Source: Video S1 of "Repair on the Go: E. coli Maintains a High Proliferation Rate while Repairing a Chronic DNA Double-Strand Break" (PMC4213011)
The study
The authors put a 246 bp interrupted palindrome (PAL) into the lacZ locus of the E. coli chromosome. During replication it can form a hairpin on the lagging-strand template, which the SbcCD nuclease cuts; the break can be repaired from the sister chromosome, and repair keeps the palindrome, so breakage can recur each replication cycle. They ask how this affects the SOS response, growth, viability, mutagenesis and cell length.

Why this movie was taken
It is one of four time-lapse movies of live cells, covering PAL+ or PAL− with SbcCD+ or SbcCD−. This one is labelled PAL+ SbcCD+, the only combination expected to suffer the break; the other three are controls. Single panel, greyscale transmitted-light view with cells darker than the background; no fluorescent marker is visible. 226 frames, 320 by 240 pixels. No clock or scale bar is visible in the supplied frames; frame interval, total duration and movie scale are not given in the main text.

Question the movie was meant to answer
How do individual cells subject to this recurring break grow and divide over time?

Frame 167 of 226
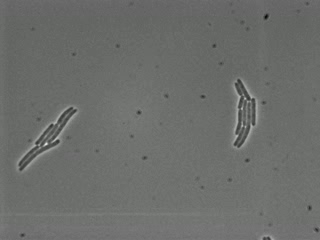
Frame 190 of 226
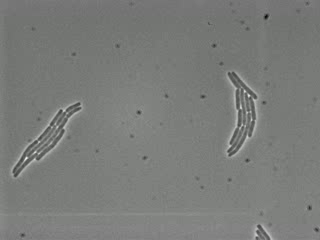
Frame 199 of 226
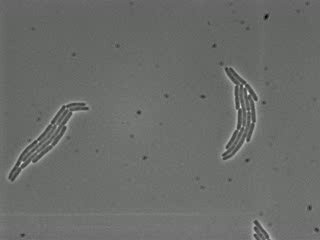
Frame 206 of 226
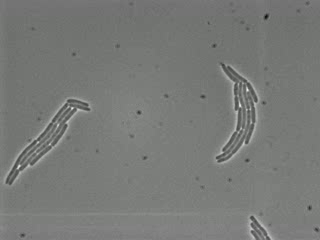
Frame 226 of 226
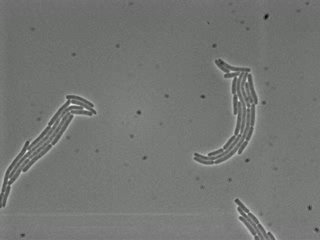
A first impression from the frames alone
A minority of cells reach two to two and a half times the founders' pinching length while still elongating. Seen: three cells show no clear cleft at the last frame although they lengthened at about the same proportional rate as relatives that divided, without swelling or lysis. Other laggards in both microcolonies divided between about frames 168 and 216. Inference: growth is uncoupled from division in some cells, not all, although all carry the same palindrome. Breakage, repair time or sister separation may therefore vary strongly between cells. SulA, another division delay and chance also fit.

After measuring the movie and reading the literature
Some bacteria with breaking DNA skip dividing
In a movie of E. coli whose chromosome is expected to break in every replication cycle, 3 of 29 traced cells kept growing at the normal rate to about two and a half to three times the founders' dividing length, which matches the filamentation the authors already counted, although one control may contain a similar cell.

The weak point comes first: the movies alone do not show that these long cells depend on the DNA break. In the PAL- SbcCD+ control one lineage reached 45-51 pixels before dividing, and one column in its crowded colony, traced at 74 pixels, may be a single filament or several cells. I could not tell. In the two SbcCD- movies the 17 cells traced at the last frame were no longer than about 24 pixels, but those colonies were not traced completely.

The observation itself holds. A bacterium with a palindrome that may be cut in every replication cycle must repair the break before dividing, and here 3 of 29 traced cells went on growing without dividing. At frame 226 they measure about 66, 58 and 70 pixels, while both founders pinched at 23-24, a ratio of 2.5 to 3. Two are sisters born before frame 155; the third is the inner daughter of a bent cell that reached about 60 pixels before cutting off a short end.

The brightness along their axes shows nothing like the clefts that separate the two sisters or the bent cell's daughters. One real cleft at the colony edge was weaker, so an early septum could be hidden. The lengths double every 43-47 frames where measured, close to about 49 for total cell area. Growth is normal and division is missing: that much is seen.

The paper already reports this. The movies were made to observe live filamentation, and its tables give 17.2% of cells over 8 micrometres and 4.8% over 15 in the break strain, against 3.1-4.4% and 0.3-0.4% in controls (Figure 6). Growth curves and spot tests look alike for all four genotypes. Those population counts, not this movie, are the reason for assigning the long cells to the break, at about 0.7. SfiA alone does not explain them, since very long cells fall strongly only when SfiA and SlmA are both removed.

The nearest other paper, PMC6959608, uses the same palindrome and finds a delay in completing cytokinesis with unchanged doubling time; it proposes lasting links between chromosomes and excludes filaments. What is left here is three single-cell growth records.

Why one cell filaments and its cousin does not is untested. The SOS reporter varies between cells in the paper, but no break, SOS or DNA signal is visible in the movie, and one sister pair is not evidence of inheritance. File S1 could not be opened. The observation is real, ordinary for this strain and in the source paper.

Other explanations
1. Background filamentation not caused by the palindrome: about 0.2 to 0.25 for these cells. For: the 45-51 px control lineage and the unresolved control column, and 4.4% of PAL- sbcDC+ cells over 8 um in the paper. Against: the paper finds over-15-um cells about 15 times commoner with the break.
2. Chains of already separated cells: about 0.1 per cell. Against: no interior peak like the nearby clefts. For: a true edge cleft was weaker than expected (-0.46), and 320x240 compression could hide early septa.
3. SulA/SfiA as sole cause: below 0.1. dsfiA still has 3.0% of cells over 15 um against 4.8%; 1.1% only in dsfiA dslmA. SOS reporter varies broadly in PAL+ sbcDC+ (Figure 2), but was not seen in these cells.
4. Persistent inter-chromosome connections delaying late septation (PMC6959608): compatible, cannot be tested here; that study excluded cells with more than two nucleoids from its averages.
5. Crowding: two long cells are interior, but the bent-cell lineage has a free outer flank; the traced cells in two control colonies' movies are short. Unlikely, though the unresolved control column is interior too.

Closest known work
PMC4213011 (source, opened, main text read in part): same strain, same phenomenon, population snapshots plus these movies; lineage lengths not given in the parts read. PMC6959608 (nearest other paper, opened): same palindrome; completion of cytokinesis is delayed with unchanged mass doubling time, SfiA-independent; averages only and filaments excluded. PMC6028544 (opened in passages): time-lapse of RecA at the same break in slow growth, median focus lifetime 1.5 min; not about filament lineages. Left as new: only single-cell lengths and growth rates for three cells, an illustration and not a finding.

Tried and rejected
Threshold segmentation merged cells and Hessian segmentation fragmented them; replaced by manual tracing. Minimal-path tracing jumped to neighbouring cells, giving a false growth stop at frames 215-226; spline traces removed it. The same error overstated two control lengths (37 and 38 px in a check, 34 px). I first dropped a 50 px control trace in a check as crossing clefts; a closer look could not settle whether that column is one cell, so the claim that controls lack such lengths is withdrawn. The fitted rate for the bent cell's daughter in a check spans a division and is not used. Tests still missing: full lineage tracking of all four movies, an SOS, RecA or membrane marker, and a count of sister pairs; the first needs a dependable segmentation, the others new data.

